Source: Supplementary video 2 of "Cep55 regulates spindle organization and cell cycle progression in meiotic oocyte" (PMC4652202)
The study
The authors take immature oocytes from the ovaries of 6-8-week-old ICR mice, let them mature in culture, and examine where Cep55 is located and what it does during meiotic maturation, using staining, live imaging, siRNA knockdown and antibody injection.

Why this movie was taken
It is part of the basic description of Cep55 localization in living oocytes. mRNA encoding a Cep55-GFP fusion was injected into the oocyte; no knockdown is mentioned for this imaging. Four panels, left to right: Cep55-GFP (green), transmitted light, DNA stained with Hoechst 33342 (shown in red), and a merge. Spinning-disk confocal, 20x objective. The printed clock (h:min:s) runs from 0 to about 3 h over 19 frames, so about 10 min apart. Scale bar 26 µm. The caption gives only the video number; the content is inferred from the text and panels, and the meiotic stage at the start is not stated.

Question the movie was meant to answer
Where is Cep55-GFP in the living oocyte relative to the DNA, and does its distribution change over time during meiosis?

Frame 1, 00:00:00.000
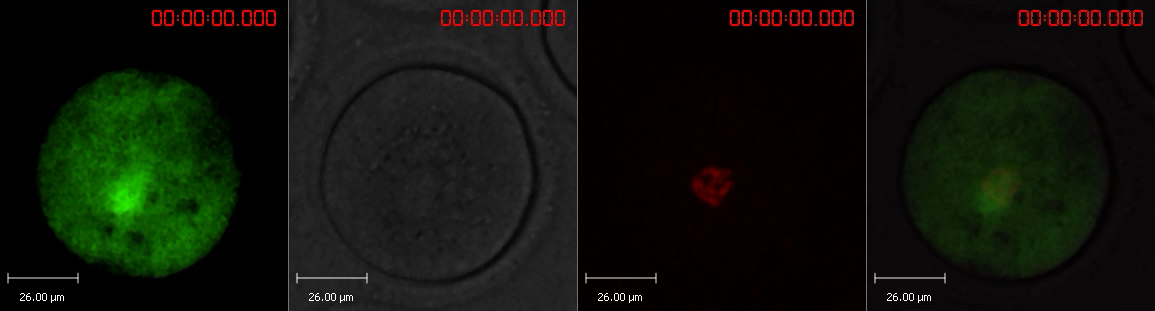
This is a fully grown mouse oocyte, about 75 µm across inside its zona, making Cep55-GFP from injected mRNA. In meiosis I, the nuclear envelope breaks down, chromosomes condense, and a spindle forms around them. Mouse oocytes have no centrioles, so microtubules grow from many acentriolar organizing centres and from around the chromatin, and these centres gather into two broad poles. The spindle then moves to the cortex, where a very unequal division expels the first polar body. In mitotic cells, Cep55 sits at the centrosome and moves to the midbody late in division, where it recruits the abscission machinery. The movie asks where this protein goes in a cell without classical centrosomes.

The oocyte is past nuclear envelope breakdown, in prometaphase or metaphase I; one plane cannot say which. The chromosomes form a condensed, lumpy ring about 15 µm wide, near the cell centre in this plane, and transmitted light shows no clear nucleus. No polar body is visible. Cep55-GFP fills the cytoplasm but concentrates about threefold in an elongated patch, roughly 24 by 17 µm, brightest about 7 µm to one side of the chromosomes and weaker through and beyond them. That size and shape suggest a tilted spindle with one brighter pole rather than DNA binding, although without a tubulin label this remains a guess. Small dark pockets are probably organelles or vesicles that exclude the protein.

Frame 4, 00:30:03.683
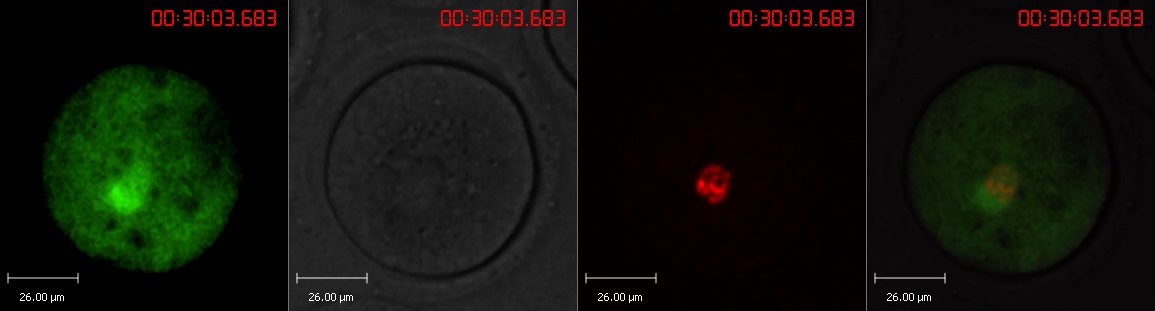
The oocyte keeps Cep55-GFP anchored beside its chromosomes, which stay gathered in one compact cluster. Over 30 minutes the cluster tightens from about 15 to 12–13 µm across, mostly in the first 10 to 20 minutes, and its lumps curve around darker gaps. A compact, stationary ring fits late prometaphase or metaphase I, with the bivalents at or near the spindle equator and the spindle seen partly end-on. Hoechst also brightens more than twofold, through compaction, dye uptake or a focus change, so the tightening may be partly optical.

The brightest Cep55-GFP stays 6 to 8 µm off the same side of the chromosomes, with a weaker extension over and past them. The whole patch keeps the length and width of a spindle. Such persistence argues against a chance cytoplasmic fluctuation and favours a stable binding site, probably a spindle pole or clustered acentriolar organizing centres. A second bright focus is not evident; the opposite pole may lie outside this plane, or Cep55 may be unequal between the poles. Neither the chromosomes nor the patch has moved appreciably toward the cortex in this plane.

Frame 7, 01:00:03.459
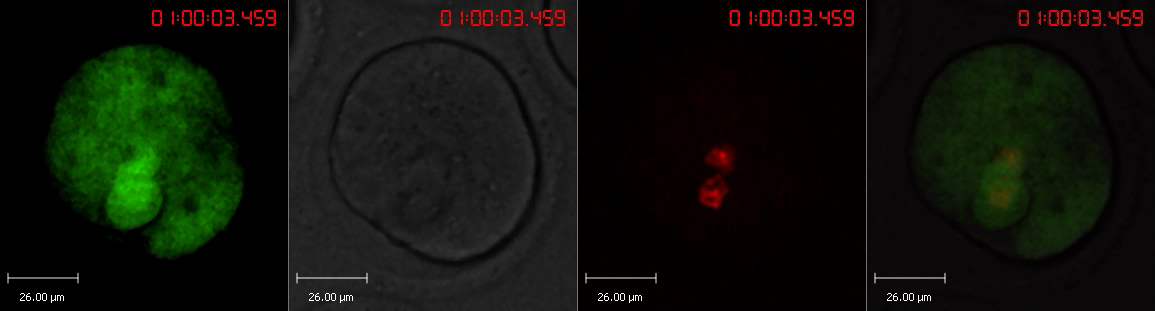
The oocyte has gone through anaphase I and is pushing out its first polar body. The chromosome cluster holds together until about 40 min, stretches into a striped, elongated mass by 50 min, and is two sets about 13 µm apart by 60 min. The outer set lies in a rounded bulge about 20 µm wide, bounded by a deep cleft that appears within the last 10 minutes as the neighbouring cortex flattens. In transmitted light the bud still lies inside the oocyte's outline, so it protrudes partly out of this plane and true separations are larger. In other mouse oocytes, anaphase I lasts about 25 min, and cytoplasmic F-actin drives the spindle into the cortex, making it protrude, before the furrow tightens (PMC6168559).

The chromosomes begin to stretch along the axis on which the Cep55-GFP patch was offset, and the outer set goes to the side of the bright focus. The focus was therefore probably the cortex-facing half or pole of a tilted metaphase I spindle.

Cep55-GFP is still brightest on that side at 50 min but rises over the stretching chromosomes; by 60 min its peak lies between the sets and it fills the bulge and neck. This fits transfer to midzone microtubules, but no compact midbody spot is visible yet, and some signal may be cytoplasm carried into the polar body.

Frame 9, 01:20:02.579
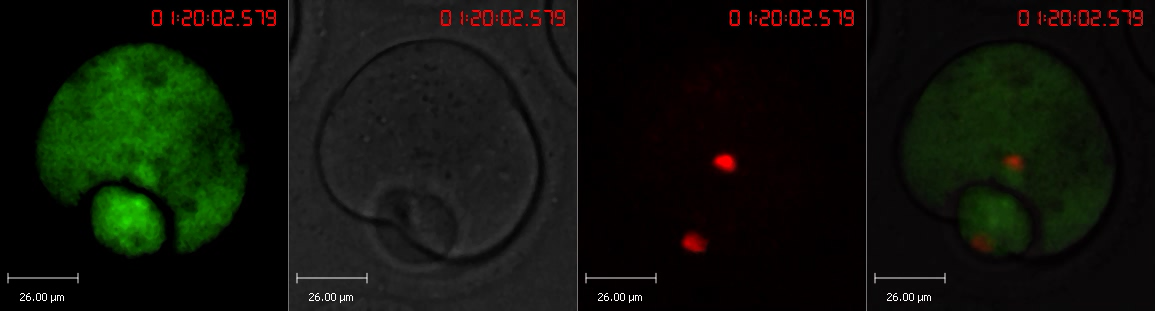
The oocyte nearly completes separation of its first polar body, as the furrow cuts between the two chromosome sets. The sets move from about 13 to 24 µm apart in the first 10 minutes, then to about 31 µm; part of the later gain may come from the bud swinging into this plane, because the polar body lies inside the oocyte's outline at 70 min and only starts to emerge at 80 min. Each set tightens into a compact mass, apparently the oocyte's first, with no nucleus visible; oocytes normally enter meiosis II without an interphase, keeping their chromosomes condensed (PMC4418673).

Midway, the oocyte's outline buckles around much of its edge, with the largest lobes on the flanks of the division site, and the polar body's edge becomes scalloped; both are smooth again by 80 min. This probably reflects a brief surge of actomyosin contraction, with blebbing where the cortex is weak.

Cep55-GFP is not concentrated on the chromosomes: it is strongest in the half of the polar body facing the oocyte, while a small patch remains in the oocyte between its chromosomes and the cleft. Signal flanking the cleft fits remnants of a split midzone. There is still no single midbody spot, and a thin bridge could lie outside this plane, so abscission is unproven.

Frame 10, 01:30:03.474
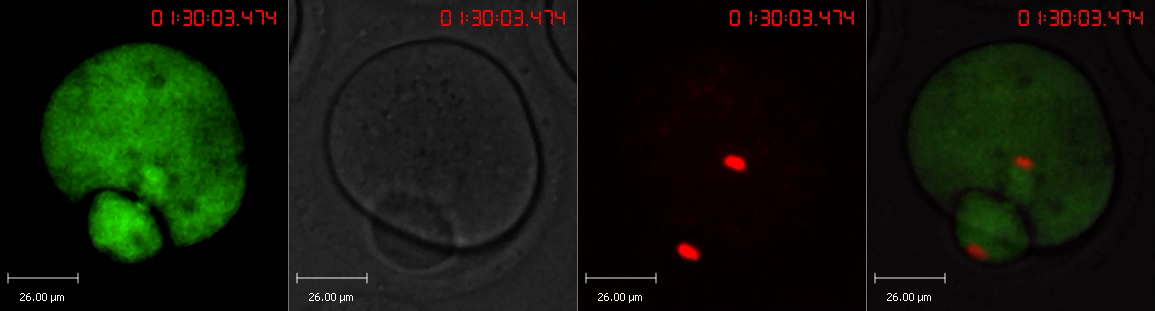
The oocyte is in telophase I, and the two cells may still be joined by a narrow bridge. Each chromosome set has tightened into a short bar about 8 µm long, lying nearly perpendicular to the line between them, and the gap has widened from about 31 to 37 µm. The polar body's set now sits close to its outer edge. The slower separation suggests that spindle elongation is ending, with the polar body shifting outward as the oocyte rounds up.

Cep55-GFP is sharpening in the remaining spindle region. The oocyte's faint patch has become a distinct focus about 5 µm from its chromosomes, on the polar-body side, trailing a weaker column to the cleft. Across from it, a small knob about 3 µm wide juts from the polar body into the cleft, almost midway between the chromosome sets. This is the first midbody candidate; the column probably marks leftover midzone microtubules, though the focus could be material for the meiosis II spindle. Without a tubulin label, neither is settled, and abscission remains unproven.

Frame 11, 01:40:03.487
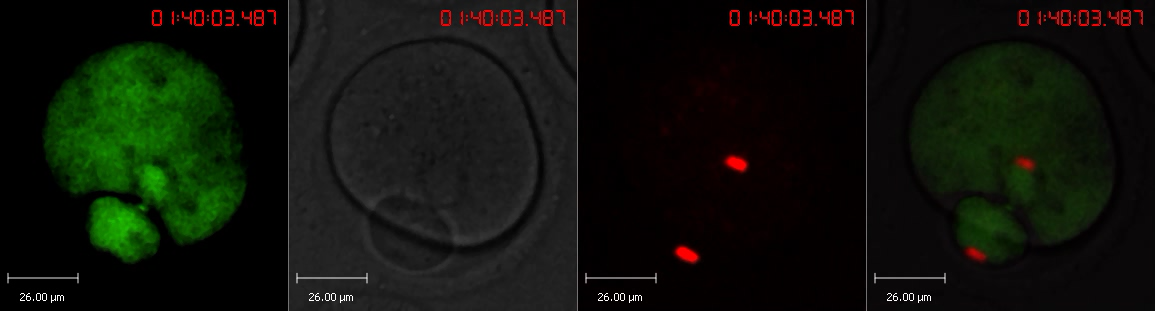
The dividing oocyte is in late telophase I, and the division site now looks more like a midbody. The small Cep55-GFP knob has become a compact spot about 3 µm long, standing out from the polar body within the cleft and still roughly midway between the chromosome sets. In mitotic cells Cep55 gathers at this position before recruiting abscission machinery, so the midbody reading is stronger, although the spot could still be a small membrane bleb.

On the oocyte side, the focus and weaker column have merged into a fuller body about 10 µm wide, narrowing toward the spot. Its alignment with the spot favours Cep55 on leftover midzone microtubules over new meiosis II spindle material, but focus drift could contribute.

The chromosome bars stay compact and separate only slightly, from about 37 to 38 µm, so spindle elongation has nearly stopped. The cleft beside the spot opens wider, yet nothing shows that the link has been cut.

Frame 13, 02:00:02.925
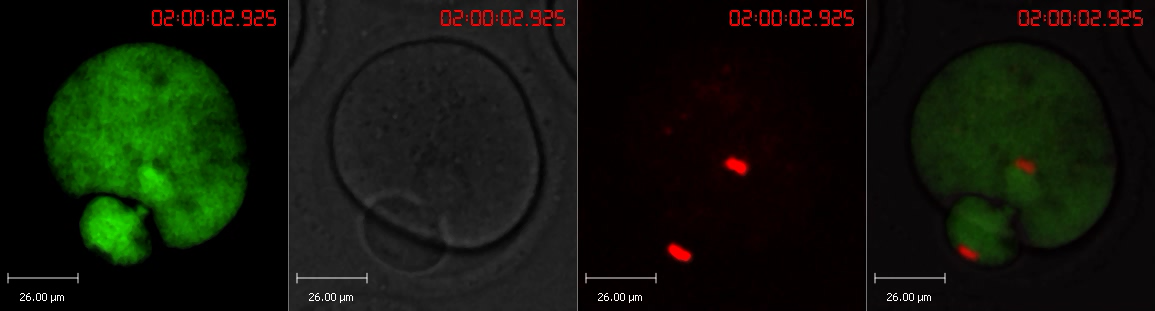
The oocyte has nearly stopped remodelling its late telophase link, and the first polar body appears still tethered. The chromosome sets stay about 38 µm apart and condensed, so spindle elongation has effectively ended. The polar body slides about 3 µm sideways against the oocyte, but its Cep55-GFP knob stays almost in place in the cleft. A free bleb should have moved with the polar body, so this favours an anchored bridge or midbody remnant. The knob is now a broader, dimmer stub rather than a compact spot, perhaps because it is being pulled or has tilted out of focus, so abscission remains unproven.

In the oocyte, Cep55-GFP persists in an oval body capped by the chromosome bar. Its taper toward the cleft has become blunter, and its signal is now strongest near the chromosomes. This could be a shrinking half of the old midzone, or material being taken into a meiosis II spindle; the blunter shape weakens my earlier preference for the midzone alone.

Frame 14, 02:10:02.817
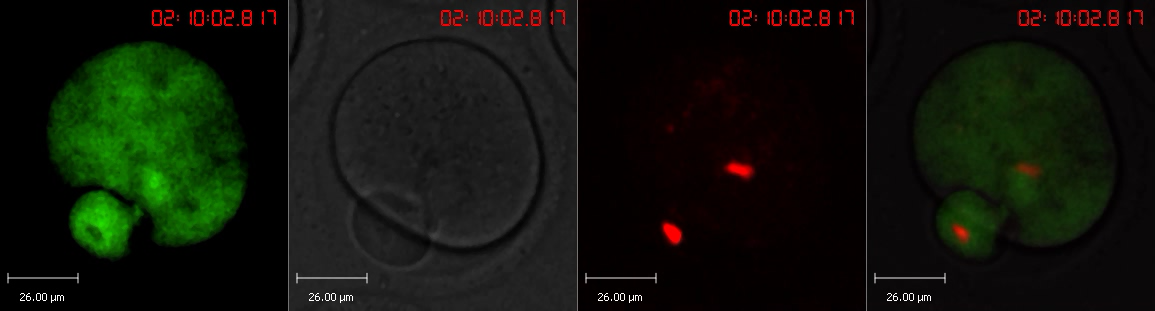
The polar body is rounding up and shifting around its tether, and its chromosomes no longer sit against the outer edge. They lie about 5 µm further inside, so the two sets are closer, at about 34 rather than 38 µm. The oocyte's set hardly moves, so this is not a spindle shortening from both ends; the polar body has probably rolled or its cytoplasm rearranged once midzone pushing stopped.

Cep55-GFP now surrounds the polar body's DNA but leaves a dark hole exactly where it lies. This is the clearest evidence that Cep55 is not bound to these chromosomes.

The polar body shifts about 5 µm sideways while its knob moves only 1 to 2 µm, which again favours an anchored bridge remnant. The knob remains faint, and abscission is still unproven.

In the oocyte, the Cep55-GFP body fades at its margins around a small focus beside the chromosomes. Midzone disassembly or early meiosis II spindle assembly could explain this, as could a focus change.

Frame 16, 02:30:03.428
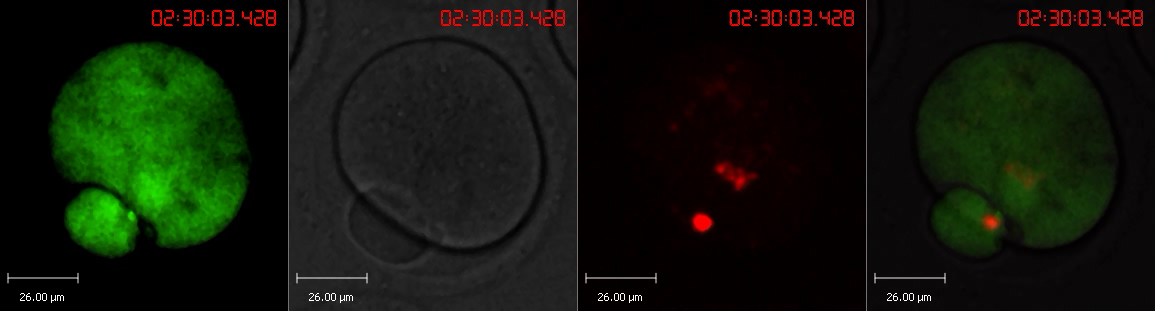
The oocyte is leaving meiosis I and appears to be entering prometaphase II. Its chromosome bar lengthens slightly by 02:20, then loosens within 10 minutes into a dimmer, ragged cluster about 15 µm across with separate lumps, as expected when chromosomes disperse before aligning on a new spindle. The Cep55-GFP patch beside them broadens instead of fading away, recalling the one-sided patch at the start. In other mouse oocytes a bipolar meiosis II spindle reforms within minutes of entry (PMC7253481), so this weakens midzone disassembly and favours early meiosis II spindle material, though tubulin is unlabelled.

The polar body's chromosomes move about 11 µm toward the oocyte by 02:20, crossing from the far side of the polar body to the cleft side, then stop, leaving the two sets about 21 µm apart. A round body can roll without changing its outline, so rolling is not excluded, but the knob moves only about 1 µm as they cross; cytoplasmic flow or pulling by leftover microtubules could also do it.

By 02:30 the polar body flattens against the oocyte, and the faint stub gives way to a bright Cep55-GFP spot at its rim, about 3 µm nearer the polar body than at 02:10. This resembles a midbody or its remnant drawn in against the polar body, but focus could contribute, and abscission remains unproven. A faint fragment, perhaps a shed bit of cytoplasm, also appears in the cleft.

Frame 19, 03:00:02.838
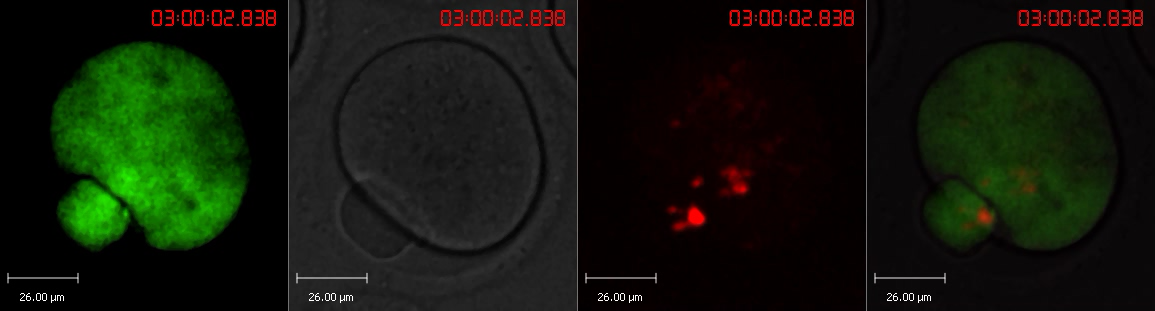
The oocyte remains in what looks like prometaphase II, with no aligned plate by the end. Its chromosomes open into separate lumps around a darker centre by 02:40, and by 02:50 one lump lies apart, toward the polar body. The Cep55-GFP patch becomes diffuse, then reappears about 10 µm along the cortex facing the polar body, overlapping that outlying lump rather than flanking the main cluster. This could be one pole of a forming, tilted spindle with a chromosome near it, but focus change or cytoplasmic flow would also fit, so spindle identity is less certain than I suggested.

The polar body's chromosomes stay compact longer, then shed smaller lumps outward by 03:00, probably because its cytoplasm is also in a meiosis II-like state, or is beginning to degenerate.

The Cep55-GFP rim spot dims but persists at the interface between the two cells. It shifts about 2 µm, the polar body's edge about 1 to 3 µm; movements this small cannot tell a spot kept by the polar body from one still anchored to both cells. In other mouse oocytes, midbody arms persist into metaphase II, suggesting that abscission follows formation of the second spindle (PMC10654508). With no plate here yet, the link may well still be intact, and nothing in the frames shows it cut.

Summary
This mouse oocyte completes a very unequal meiosis I division and appears to enter meiosis II. Its spindle is unlabelled and is inferred from the chromosomes. Until about 40 min the chromosomes stay clustered, with Cep55-GFP concentrated just to one side in a spindle-sized patch. The stage is not certain, but anaphase so soon favours metaphase I, seen tilted or nearly end-on. The chromosomes stretch apart by 50 min. By 60 min they form two sets about 13 µm apart, and the outer one lies in a budding polar body that protrudes partly out of the plane. Known drivers are spindle elongation, F-actin that pushes the spindle into the cortex (PMC6168559) and an actomyosin furrow. The oocyte's cortex buckles briefly at 1:10. The gap reaches 31 µm at 1:20 and plateaus near 38 µm at 1:40–2:00, while each set becomes a short bar. Cep55-GFP moves into the region between them, then persists as a body in the oocyte and a small knob in the cleft. From about 2:30 the oocyte's chromosomes loosen, as in prometaphase II, but form no plate by 3:00. Abscission is never directly seen.

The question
Partly answered. Cep55-GFP is throughout the cytoplasm, but its enriched pool, two- to threefold above it, changes place. At 0:00–0:40 it flanks and partly overlaps the chromosomes, brightest about 7 µm to the side where the polar body later forms, consistent with a spindle pole or organizing centres. At 1:00 it fills the region around and between the separating sets. At 1:30–1:40 it forms a body beside the oocyte's bar and a cleft spot, consistent with midzone and midbody; antibody staining in another study places CEP55 at the mouse oocyte midbody ring (PMC10654508). At 2:10 a signal gap at the polar body's DNA argues against chromosome binding there. From 2:30 a broad patch lies beside the loosening chromosomes, and by 3:00 it has shifted about 10 µm along the cortex. The redistribution is clear; the structures are not, without tubulin or pericentrin markers, an identified GFP-only control or other planes. Overexpression could also alter localization.

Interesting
First, the polar body's chromosomes move back toward the oocyte after 2:00, about 11 µm between 2:10 and 2:20, crossing the polar body. Leftover microtubules, cytoplasmic flow or rolling could cause this. I am fairly sure of the movement, not its cause. It may not be a regular step: in the paper's companion movie, whose label I could not confirm, they stay near the outer edge. Three-dimensional imaging with labelled tubulin, or brief nocodazole after anaphase, would test this.

Second, the Cep55-GFP body stays beside the oocyte's chromosomes from 1:30 and broadens at 2:30. Material from the first spindle might be reused in the second. A patch also brightens beside loosening oocyte chromosomes in the companion movie, so the association may recur, but reuse itself remains a low-confidence idea, because focus drift or midzone decay also fits. Photoconvertible Cep55 with tubulin and pericentrin markers could trace it.

Third, the cleft knob lags behind the sliding polar body at 1:40–2:10, then becomes a bright spot at the polar body's rim by 2:30. This could be a midbody drawn against the polar body, before or after its link to the oocyte is cut. Abscission in other mouse oocytes is thought to follow metaphase II spindle formation (PMC10654508), so the link may outlast this movie. Confidence is low. Labelling membrane and midbody proteins, and testing cytoplasmic continuity by photobleaching one cell, would show when the bridge closes.

